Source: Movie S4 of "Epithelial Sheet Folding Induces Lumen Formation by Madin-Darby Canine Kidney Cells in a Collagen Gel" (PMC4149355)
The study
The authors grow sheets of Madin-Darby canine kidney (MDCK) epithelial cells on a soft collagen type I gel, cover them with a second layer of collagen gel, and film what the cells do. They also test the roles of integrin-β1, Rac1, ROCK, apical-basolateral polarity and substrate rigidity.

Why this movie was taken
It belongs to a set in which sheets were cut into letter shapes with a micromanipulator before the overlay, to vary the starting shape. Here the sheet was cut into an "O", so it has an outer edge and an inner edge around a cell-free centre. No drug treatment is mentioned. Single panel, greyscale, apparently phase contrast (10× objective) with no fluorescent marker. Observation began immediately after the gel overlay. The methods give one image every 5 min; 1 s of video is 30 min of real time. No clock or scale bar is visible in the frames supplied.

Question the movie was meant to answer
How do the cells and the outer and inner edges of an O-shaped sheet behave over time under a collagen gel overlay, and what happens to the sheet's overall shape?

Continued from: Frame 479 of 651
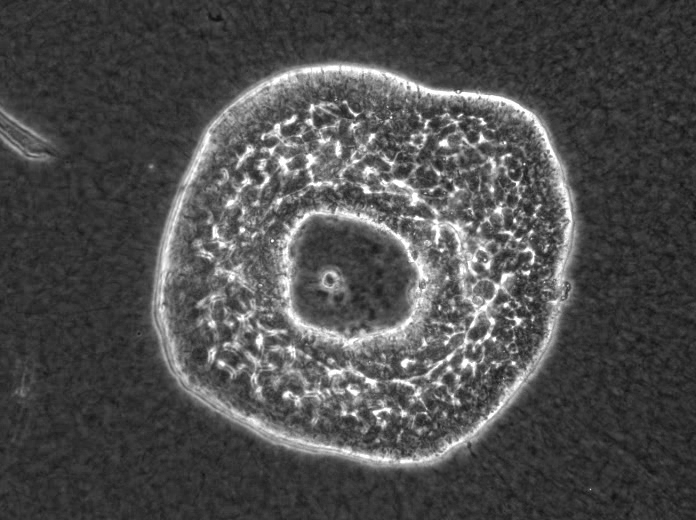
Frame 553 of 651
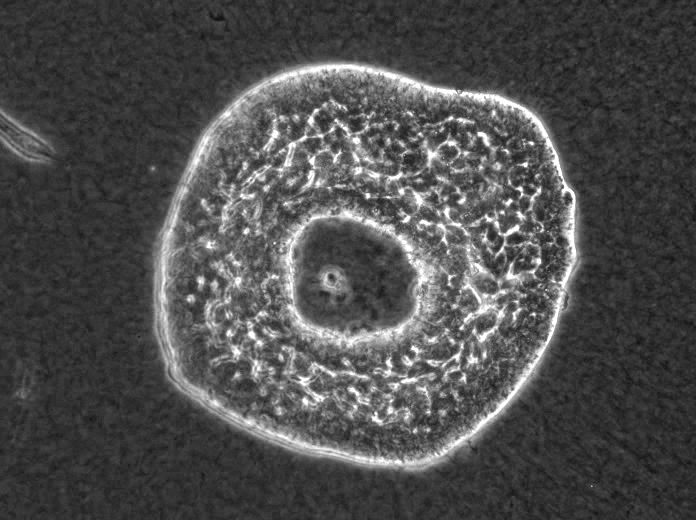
The two fronts meet on the right side of the ring early in this interval, and the last distinct patch between them disappears. About 40 minutes in, roughly 17 hours after the overlay, the outer front reaches the collar's limit and a single bright band replaces both lines. The hook goes at the same time. Over the rest of the two and a half hours, the oblique row branches and fragments, and the line above the gap breaks into separate borders. In L- and E-shaped sheets from the same study, lines left where opposed folds meet also fade, so break-up of a seam need not mean retreat.

The gap keeps nearly the same area, so rim cells have resisted wound-like closure for about 18 hours. The collar remains granular and radially striated on the right, so its cells probably still pull radially.

On the right flank, cell outlines sharpen almost to the margin although the front has already passed, so they may lie in the upper layer. At upper left, scattered borders link late into long, edge-parallel lines of uncertain meaning. A small peak forms on the right margin midway and persists, probably where rim tension or anchorage is uneven.

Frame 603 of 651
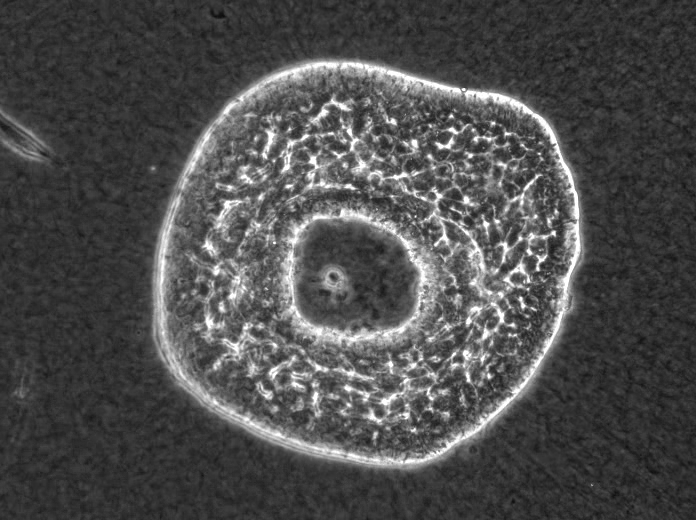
Cells along the line where the folds met on the right realign, while the gap keeps nearly the same area after about 20 hours. Over roughly 100 minutes, short borders on the right extend and link into a smooth arc well outside the rim, and a fine line above the gap lengthens toward it. On the right the arc runs close to where the two fronts came together, so it is probably a rearrangement of the seam rather than a fresh advance of the inner fold. Exchange of neighbours under tension could make such a line break and re-form.

The arc meets a bright junction of borders from which others fan toward the outer margin, perhaps a point where tension from both rims converges.

The outer rim again smooths: the right-hand peak shifts along the margin and flattens, and the lower-left corner rounds late, as expected of a cohesive edge under tension. The outer footprint grows by about 1%, so it is no longer drawing in; the tissue may be relaxing or swelling. At upper left, the long lines break into separate borders, so they did not mark a re-forming front.

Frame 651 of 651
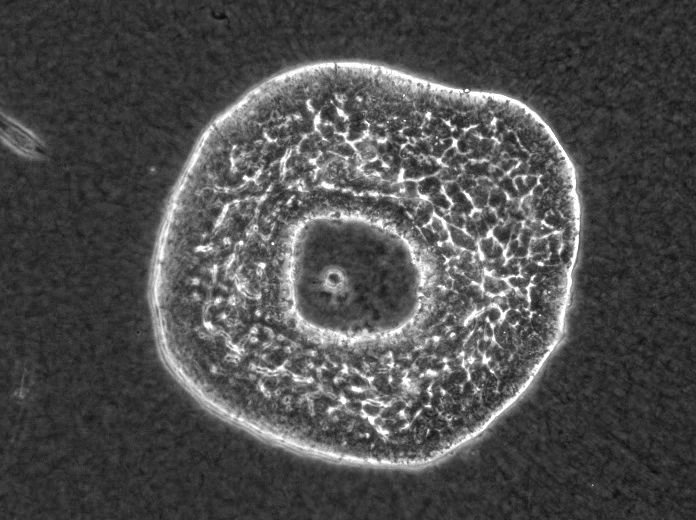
The ring ends the movie still open around its gap, with its two folds apparently joined across the lower and right parts and its cells still exchanging borders. Over about 95 minutes, the short borders above the gap join into a brighter, beaded line along the collar. The smooth arc on the right breaks up early, and a coarse polygonal mesh replaces it and reaches almost to the right margin. The junction of fanning borders also merges into this mesh, so it was at most a passing focus of tension. At lower left, long borders give way to small rounded outlines, perhaps cells rounding up or small fluid-filled spaces, which phase contrast cannot distinguish.

After about 22 hours the gap is only modestly smaller, mainly because its upper-left corner filled in. The outer footprint, which had shrunk by about a tenth, has regained a few per cent and is rounder. Neither rim spread or closed the hole; instead fronts from both rims crossed the sheet and met, which strongly favours edges folding over their own sheet, probably by integrin-β1 traction on the overlay. Two layers and a lumen between them are not resolved here, and complete covering of the upper part is not shown.

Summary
MDCK cells form a cohesive sheet whose free edges normally crawl or contract to close gaps, as other epithelia do (PMC4510701). Here collagen also touches the apical side, so edge cells can probably grip it through integrin-β1 and pull back over their own sheet. Times use the stated 30 min per video second, which makes a file frame about 2 min and the movie about 22 h. Within the first 2 h the outer margin drew in slightly and a granular band appeared inside it. From about 2 h its inner limit, a line of bright borders, moved steadily inward over the sheet while the outline barely shrank. The inner rim followed: hints at 3–4 h, a radially striated collar by 6–8 h, and a shorter advance. The two fronts approached below the gap at about 8 h, met at lower right by about 10 h, and met on the right at about 17 h, where a last patch of distinct cells disappeared. The lines left behind then broke up and re-formed. Corners and notches smoothed, as expected under rim tension. The outer footprint fell by about a tenth, then regained a few per cent. The hole stayed open, only modestly smaller.

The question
The movie answers this largely. The overall shape is clear: the O stays an O for about 22 h, neither spreading nor closing its gap, while both outlines smooth (frames 1, 149, 257, 651). Both edges send a front over the sheet, away from the surrounding gel and the hole respectively (frames 89–149, 177–255), and the fronts converge and merge in the lower and right parts (frames 229–317, 333–501). This is what folding of both margins predicts, and other films of the study agree: L- and E-shaped sheets show opposed fronts meeting along the midline, and a three-dimensional film shows an edge folded over its own sheet. Closure of the folds would leave a ring-shaped space between two layers. That lumen is an inference here, since phase contrast resolves neither layers nor fusion, and the fronts cannot be followed in the upper right. There is no uncovered control or perturbation to test the cause.

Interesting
1. The inner front started later and travelled less far than the outer one (frames 55–317), so the folds met nearer the hole. Opposite curvature, cutting damage or cell density might slow it. I am fairly sure of the difference and unsure of the cause. Cutting holes of different sizes and imaging membrane-labelled cells in vertical section would test this.

2. The right flank closed about 7 h after the lower right (frames 301–501). Its front remained near the margin until about frame 350, then crossed quickly. Anchorage, cell density or the initially blurred, perhaps thicker tissue there could delay folding. I am confident of the delay, not of the reason. Mapping gel displacement beside early and late sectors would help. The lines that later broke and re-formed (frames 479–651) are probably seam cells rearranging; E-cadherin imaging would show whether the fronts had fused.

3. The isolated cell in the gap stayed round throughout, while an isolated elongated cell outside retracted and re-extended (frames 257–301). The round cell may be dead or damaged, or the gap may support spreading poorly. I favour damage, with low confidence. A viability dye and healthy single cells placed in gaps would separate these; the latter would also test whether poor adhesion contributes to the lack of closure.

